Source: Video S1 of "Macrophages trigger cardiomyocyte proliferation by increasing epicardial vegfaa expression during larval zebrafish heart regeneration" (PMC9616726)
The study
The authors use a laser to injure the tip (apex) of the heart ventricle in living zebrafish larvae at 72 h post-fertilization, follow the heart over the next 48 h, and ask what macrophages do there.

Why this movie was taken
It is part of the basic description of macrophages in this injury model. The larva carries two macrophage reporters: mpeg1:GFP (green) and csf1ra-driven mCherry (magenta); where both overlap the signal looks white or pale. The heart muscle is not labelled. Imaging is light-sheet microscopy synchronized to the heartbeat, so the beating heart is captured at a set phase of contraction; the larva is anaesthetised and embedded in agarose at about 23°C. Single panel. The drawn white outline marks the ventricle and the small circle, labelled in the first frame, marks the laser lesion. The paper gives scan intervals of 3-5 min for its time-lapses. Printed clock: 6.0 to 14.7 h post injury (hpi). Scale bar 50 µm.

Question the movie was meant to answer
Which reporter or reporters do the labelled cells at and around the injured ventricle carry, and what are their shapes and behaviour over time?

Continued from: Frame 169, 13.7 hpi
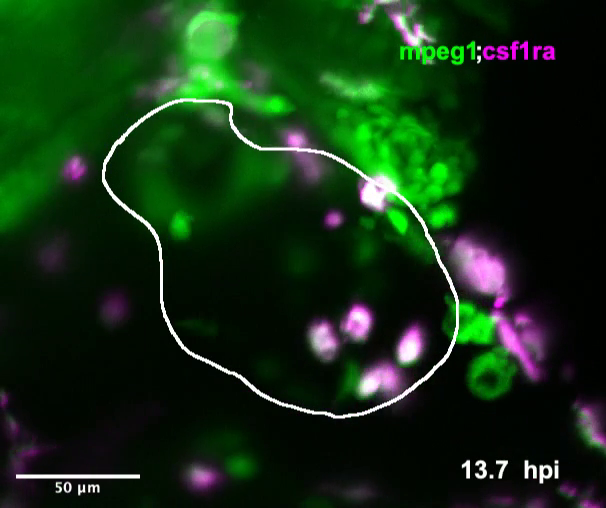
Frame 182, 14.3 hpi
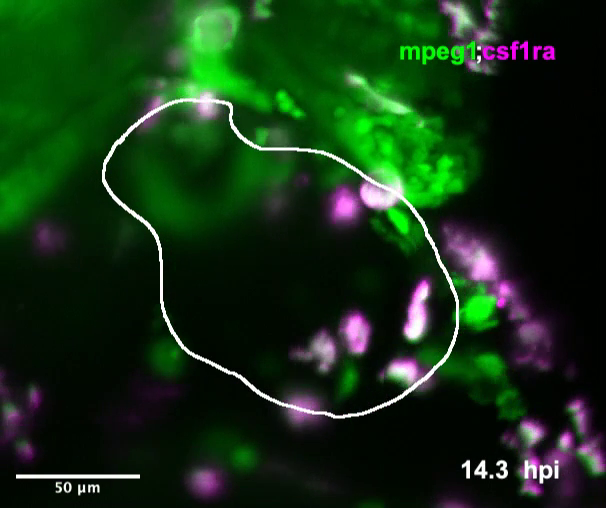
The macrophages leave their compact states and resume crawling, which makes a lasting vacuole a weaker reading of the mpeg1-dominant ring beyond the apex. Its dark centre fills from about 13.9 hpi, and by 14.3 it has broken into ragged lobes, with faint signal reaching toward the wall; no captured target is visible. Its neighbour, which straddled the margin, draws back outside and compacts, while the broad csf1ra-rich body turns ragged. The csf1ra-rich rod slides away along the distal file and is lost as branched double-positive cells gather there.

Near the lesion, one double-positive cell alternately stretches and shortens, probably through actin-driven probing. Another reaches across the apical margin at about 14.2, then pulls back inside, while a blurred csf1ra-rich companion settles at the outline.

Other cells migrate in bursts. On the opposite side, a rounded mpeg1-dominant cell stretches along the wall at 13.8, then probably rounds up just outside, about 50 µm away. A csf1ra-rich cell waits from 13.9 to 14.2, then moves about 20 µm beside the bright double-positive cell on the outline.

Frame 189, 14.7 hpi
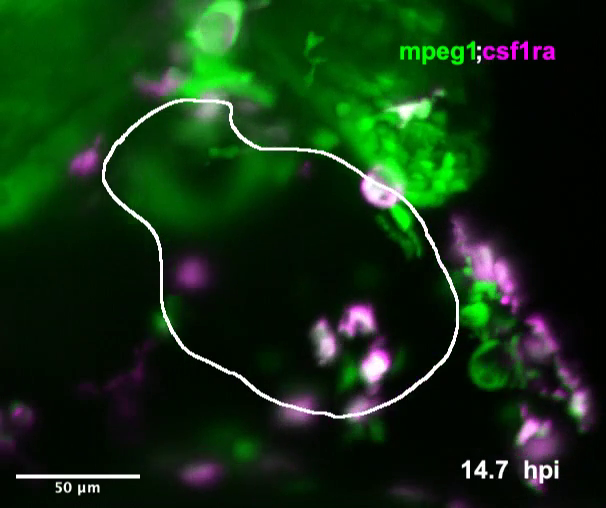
The macrophages end the movie still probing and trading places, with no settled arrangement at the wound. Beside the lesion, the stretched double-positive cell rounds up at 14.4 hpi, sends a process toward its neighbours at 14.5 and pulls in among them by 14.6, as expected of actin-driven extension and rear contraction. One neighbour curls into an arch, while the double-positive cell nearest the margin fades against it, probably changing depth.

Beyond the apex, the mpeg1-dominant lobes gather from 14.4 and by 14.7 form a ring about 20 µm across. My demotion of the vacuole reading was too firm: the hollow state recurs, so repeated cupping or a reforming vacuole both fit, without visible cargo.

The csf1ra-rich cell leaves its double-positive partner and probably crosses to the opposite wall, about 65 µm in 9 minutes. That exceeds three times the mean speed of ventricular macrophages in comparable larvae [PMC7604347], and the cell is blurred throughout, so passive transport or swapped identities are as likely as crawling.

Outside the basal part of the outer wall, a packed mpeg1-bright mass is now about four times brighter than at the start and resolves into small rounded units. Accumulating macrophages or deeper tissue drifting into view would both explain it. Neither reporter profile thus predicts a fixed shape or motility; whether they mark separate subsets stays open.

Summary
Macrophages respond to the injured ventricle as a changing, locally patrolling population. At 6.0 hpi they already crowd the apex, consistent with gathering at such lesions from 2 hpi [PMC7604347]; their arrival was not filmed. From 6.3 hpi an mpeg1-dominant cell branches over the lesion, and cells nearby alternate between rounded and branched or stretched states, probably through actin-driven protrusion and rear contraction. mpeg1-dominant cells interlace branches across the apical third at 9.0 and recompact into partly hollow bodies by 9.6. Double-positive cells persist near the lesion, while others pass in both directions across the outline from 6.6 onward. Cells with different profiles repeatedly touch, sometimes with an mpeg1 rim around a csf1ra-rich body (8.2-8.3, 10.95), then separate, favouring brief contact over engulfment. A csf1ra-dominant cell lingers at mid-ventricle, flows through its own process at 10.8-11.0, and probably leaves between 12.1 and 13.1. At 14.7 compact double-positive cells remain near the lesion and a mixed group lies beyond the apex. A packed mpeg1-bright mass outside the outer wall brightens about fourfold, as accumulation or a shift in depth. No net arrival at the lesion, completed uptake or repair is demonstrated.

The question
Largely answered for reporters. Cell-sized signals fall into two classes: about a quarter carry mpeg1 with little or no csf1ra, and most of the rest carry csf1ra together with mpeg1. Within the second class mpeg1 brightness varies continuously, so "csf1ra-dominant" cells are its mpeg1-dim end, and almost none lack mpeg1. That supports macrophage identity for them; the mpeg1-only class is likely macrophages but could include a few neutrophils, which lack the csf1r reporter [PMC7604347]. Double-positive cells are often compact near the lesion, yet also elongate and crawl (7.7, 9.3–9.6, 10.3). mpeg1-dominant cells are often ragged or branched, but round up or become hollow (9.0 versus 9.6; 14.3 versus 14.7). csf1ra-dominant cells range from lingering with beaded processes (9.0) to fast movement (11.9, 14.5). Profile therefore shows tendencies, not fixed behaviours. In other zebrafish tissue single macrophages also pass through several shapes within 30 minutes [PMC8115330]. The movie cannot settle whether the classes are subsets, activation states or uneven transgene expression, or whether cells lie in the wall, on it or in the lumen.

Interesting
1. mpeg1-dominant cells just beyond the apex repeatedly become hollow (cup from 10.6, ring at 13.5, broken by 14.3, ring again at 14.7), and one ring encloses a csf1ra-rich body for a single time point (10.95). This could be macropinocytosis, repeated phagocytic cupping, a reforming vacuole or chance overlap. The recurrence is clear; the mechanism and whether one cell does it are not. A companion movie with labelled muscle marks internalised myocardial debris, so uptake is plausible here but unseen. Labelled debris plus membrane and lysosome markers would test it.

2. Cells cross the outline both ways and form a file linking the wall to the distal cluster (12.9). In comparable larvae macrophages patrol the pericardium and reach the injury from adjacent points on its wall [PMC7604347], so the file may follow that wall. Confidence is moderate for travel, low for crossing: the outline is fixed and depth unresolved. Volumetric imaging with pericardial, epicardial and myocardial labels, and photoconverted macrophages, would test it.

3. A csf1ra-dominant cell can linger for hours and then migrate (12.1–13.1), suggesting switchable residence; macrophages stay on injured ventricles about nine hours on average [PMC7604347]. Other, blurred csf1ra-rich cells cover 65–70 µm in 9–15 minutes, well above the reported mean of 2.1 µm/min, so some may be carried passively or be confused with neighbours. Single-cell photoconversion with faster volumetric imaging, and timed Csf1r inhibition, would test identity and control.

